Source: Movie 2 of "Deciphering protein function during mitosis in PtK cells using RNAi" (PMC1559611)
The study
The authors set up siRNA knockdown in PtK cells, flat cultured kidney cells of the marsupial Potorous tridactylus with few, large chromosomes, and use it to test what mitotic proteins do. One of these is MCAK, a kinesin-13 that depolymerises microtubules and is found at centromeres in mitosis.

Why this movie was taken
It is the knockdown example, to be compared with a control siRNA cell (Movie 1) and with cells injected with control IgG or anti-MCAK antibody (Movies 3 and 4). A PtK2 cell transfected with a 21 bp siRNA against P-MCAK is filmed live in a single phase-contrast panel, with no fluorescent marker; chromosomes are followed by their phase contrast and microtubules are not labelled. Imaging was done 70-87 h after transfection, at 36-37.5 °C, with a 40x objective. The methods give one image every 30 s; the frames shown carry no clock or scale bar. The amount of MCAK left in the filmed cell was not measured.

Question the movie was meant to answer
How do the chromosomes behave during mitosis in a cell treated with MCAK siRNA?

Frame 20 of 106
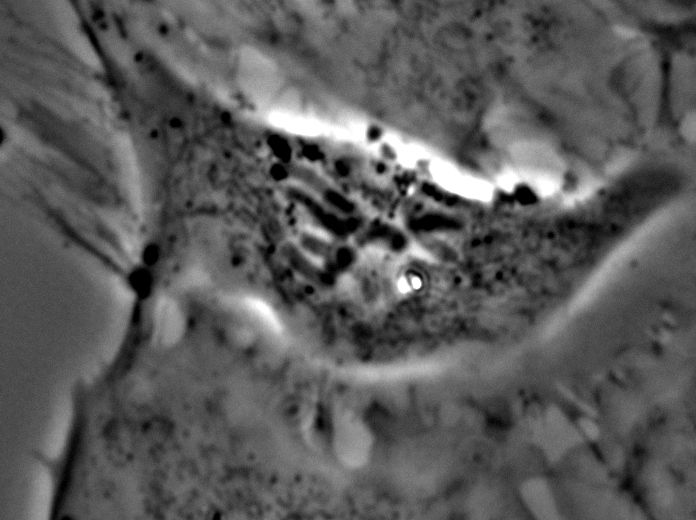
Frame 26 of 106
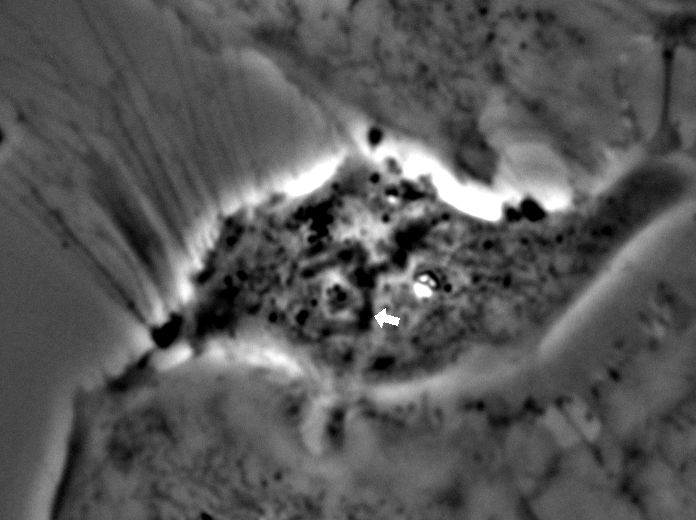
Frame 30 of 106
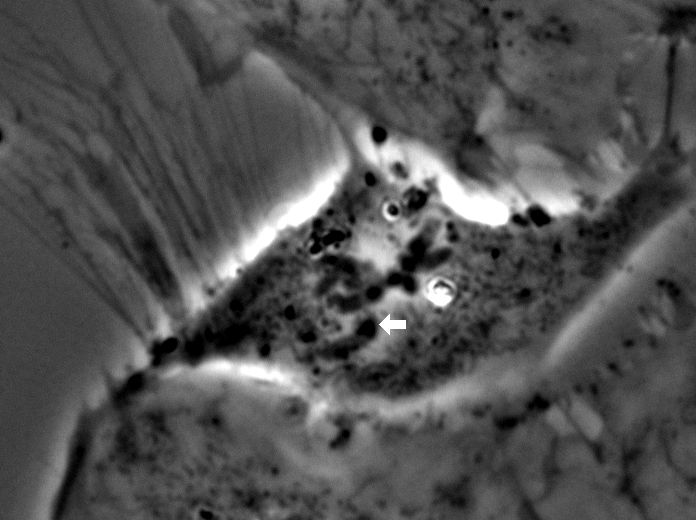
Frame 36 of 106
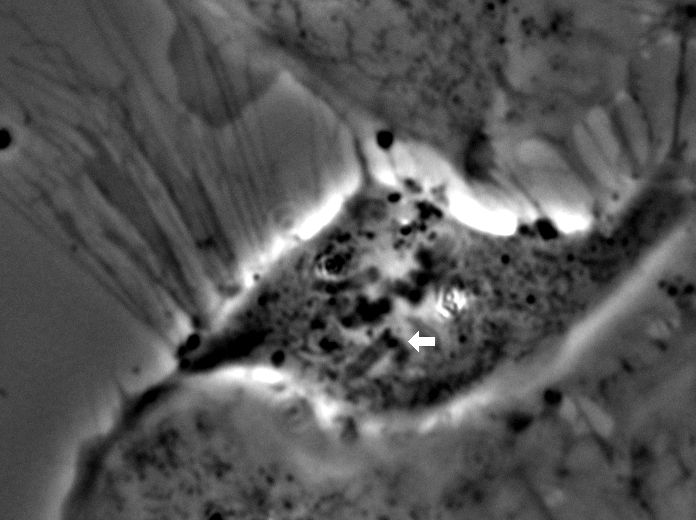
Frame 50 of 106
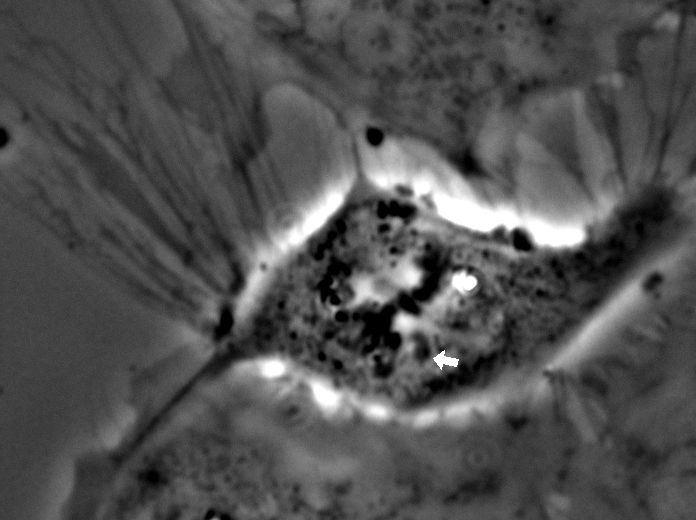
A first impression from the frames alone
Two neighbouring off-plate chromosomes part company: the rod joins the plate, the compact one stays out, then joins quickly. At frames 36-40 a long rod and a shorter body make a V with its apex toward the central group. By frame 43 the rod lies with the central masses, while the compact body stays isolated across a clear zone on the tail side. It lingers there to frame 50 and reaches the plate edge by frame 52, about 1 min at 30 s per image. A long stay followed by a fast move suggests a switch in attachment state (gain of the second pole, or lateral transport) rather than uniformly slow movement. That would be informative about how low MCAK delays alignment: capture or correction may be slow while the motility itself is intact. The mechanism is inference, and control PtK cells can also have a late chromosome.

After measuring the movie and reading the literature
Late chromosome backs off, then joins the plate
In one dividing kidney cell treated to reduce the motor MCAK, one late chromosome moved out from the central group, hovered for about three minutes and came back, a behaviour the authors already report for this movie and whose like also appears in one control cell of each kind.

What cannot be tested comes first. Whether the chromosome changed its attachment cannot be known from phase contrast, and its final arrival rests on one frame-to-frame link that is not proven. Everything below concerns one chromosome in one MCAK-siRNA cell.

The first reader saw a rod and a compact chromosome part company, the rod joining the plate and the compact one waiting before a quick final move. The separation is there. At frames 36-41 the two form a V pointing at the plate, and by 42-43 the rod's inner end has merged with the central mass while the body stands alone.

Tracking changes the rest. The body did not simply wait. Measured from the central group it came in from 69 to 55 pixels (frames 38-41), went out to 74 by frame 43, hovered at 65-74 for about three minutes, and was back to 57 by frame 50. Outward and return steps are both roughly 2-3 um/min at a scale estimated from Figure 3. The isolated body is gone by frame 51, one frame earlier than stated. Only the unresolved step from 50 to 51 would be faster. There a dark lobe already sat at the plate edge and the body was fading; the edge advanced 11 pixels as the body vanished but was partly back by 53-54. Arrival is likely, not certain.

Movement in both directions at similar speed is what oscillating prometaphase chromosomes do (PMC5372006). A second attachment, or sliding along the rod's fibre, may have accompanied the return, but speed does not show it, because the body moved about as fast when leaving.

The link to MCAK is not supported by the other movies. A late chromosome appears in 3 of 3, including both controls: an isolated body at frames 19-24 with control siRNA and a long chromosome separate at 53-63, joining at about 66-67, with control IgG. The anti-MCAK cell shows one too. The control-siRNA body lingers and joins without clear regression, so it matches only in part. With one cell per condition, rates cannot be compared; the paper's own counts are higher with MCAK RNAi, so a contribution is not excluded.

The source paper covers this. It cites Video 2 for multiple attempts at congression, the movie's arrow marks this chromosome, and Table 1 gives 33% of control and 49% of RNAi cells. Figure 2 shows the same lingering in fixed cells. Left as new is only a track of one chromosome. The observation is partly confirmed, its mechanism cannot be told, and the event is ordinary.

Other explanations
1. Attachment change at 48-50 (gain of second pole, or sliding beside the rod's fibre). About 30% that it accompanied the return; not exclusive of the best explanation. For: a known route in PtK1 and the rod had reached the plate first. Against: nothing labelled; a similar speed was reached on the way out, so speed does not diagnose it.

2. Focus or identity error: the body left focus and the frame-51 lobe is the one already there. About 20%. For: lobe present since 46, body fading at 50, plate edge partly back by 53-54. Against: edge advanced 11 px as the body vanished; no body reappears nearby.

3. The V at 36-41 is one bent chromosome. About 10%. For: arms joined at 36-37 and 40. Against: a clear zone without visible link by 43.

4. Frame loss or splice. About 5%. No jump at 41-52; jumps only at 5-6, 23-28, 35-36, 63-64. No clock in the file, so a dropped frame cannot be fully excluded.

5. MCAK-specific slow capture or correction with intact motility. Untestable from 1 cell; 2 of 2 control movies also have a late chromosome.

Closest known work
Nearest: PMC1559611 (opened): same movie, same arrowed chromosome, same behaviour class. Left as new: only a frame-by-frame track and approximate speeds of 1 chromosome.
PMC5372006 (opened by passages): oscillating mono-oriented chromosomes, direction switching, a PtK1 polar chromosome sliding along a neighbour's k-fibre; CENP-E-dependent congression about 1.5 um/min in human cells. Same: a late chromosome that then congresses without MCAK loss. Differs: attachments were seen there.
PMC11870468 (abstract only): loss of kinetochore MCAK delays congression.
PMC3748344 (search result only): CENP-E and MCAK in lateral to end-on conversion; untested here.

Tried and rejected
'Long stay, then fast move': rejected, the body first moved out at 41-43, also relative to the central group. Arrival at frame 52: rejected, isolated body gone by 51. Dark-area conservation for identity across 50-51: indecisive. Plate front as the reference: jumps when the rod merges (381 to 394 at 41-42), which makes the excursion look smaller; replaced by the group centroid, itself dependent on the chosen window. IgG rod: segmented separately at 53-63, read by eye after that.

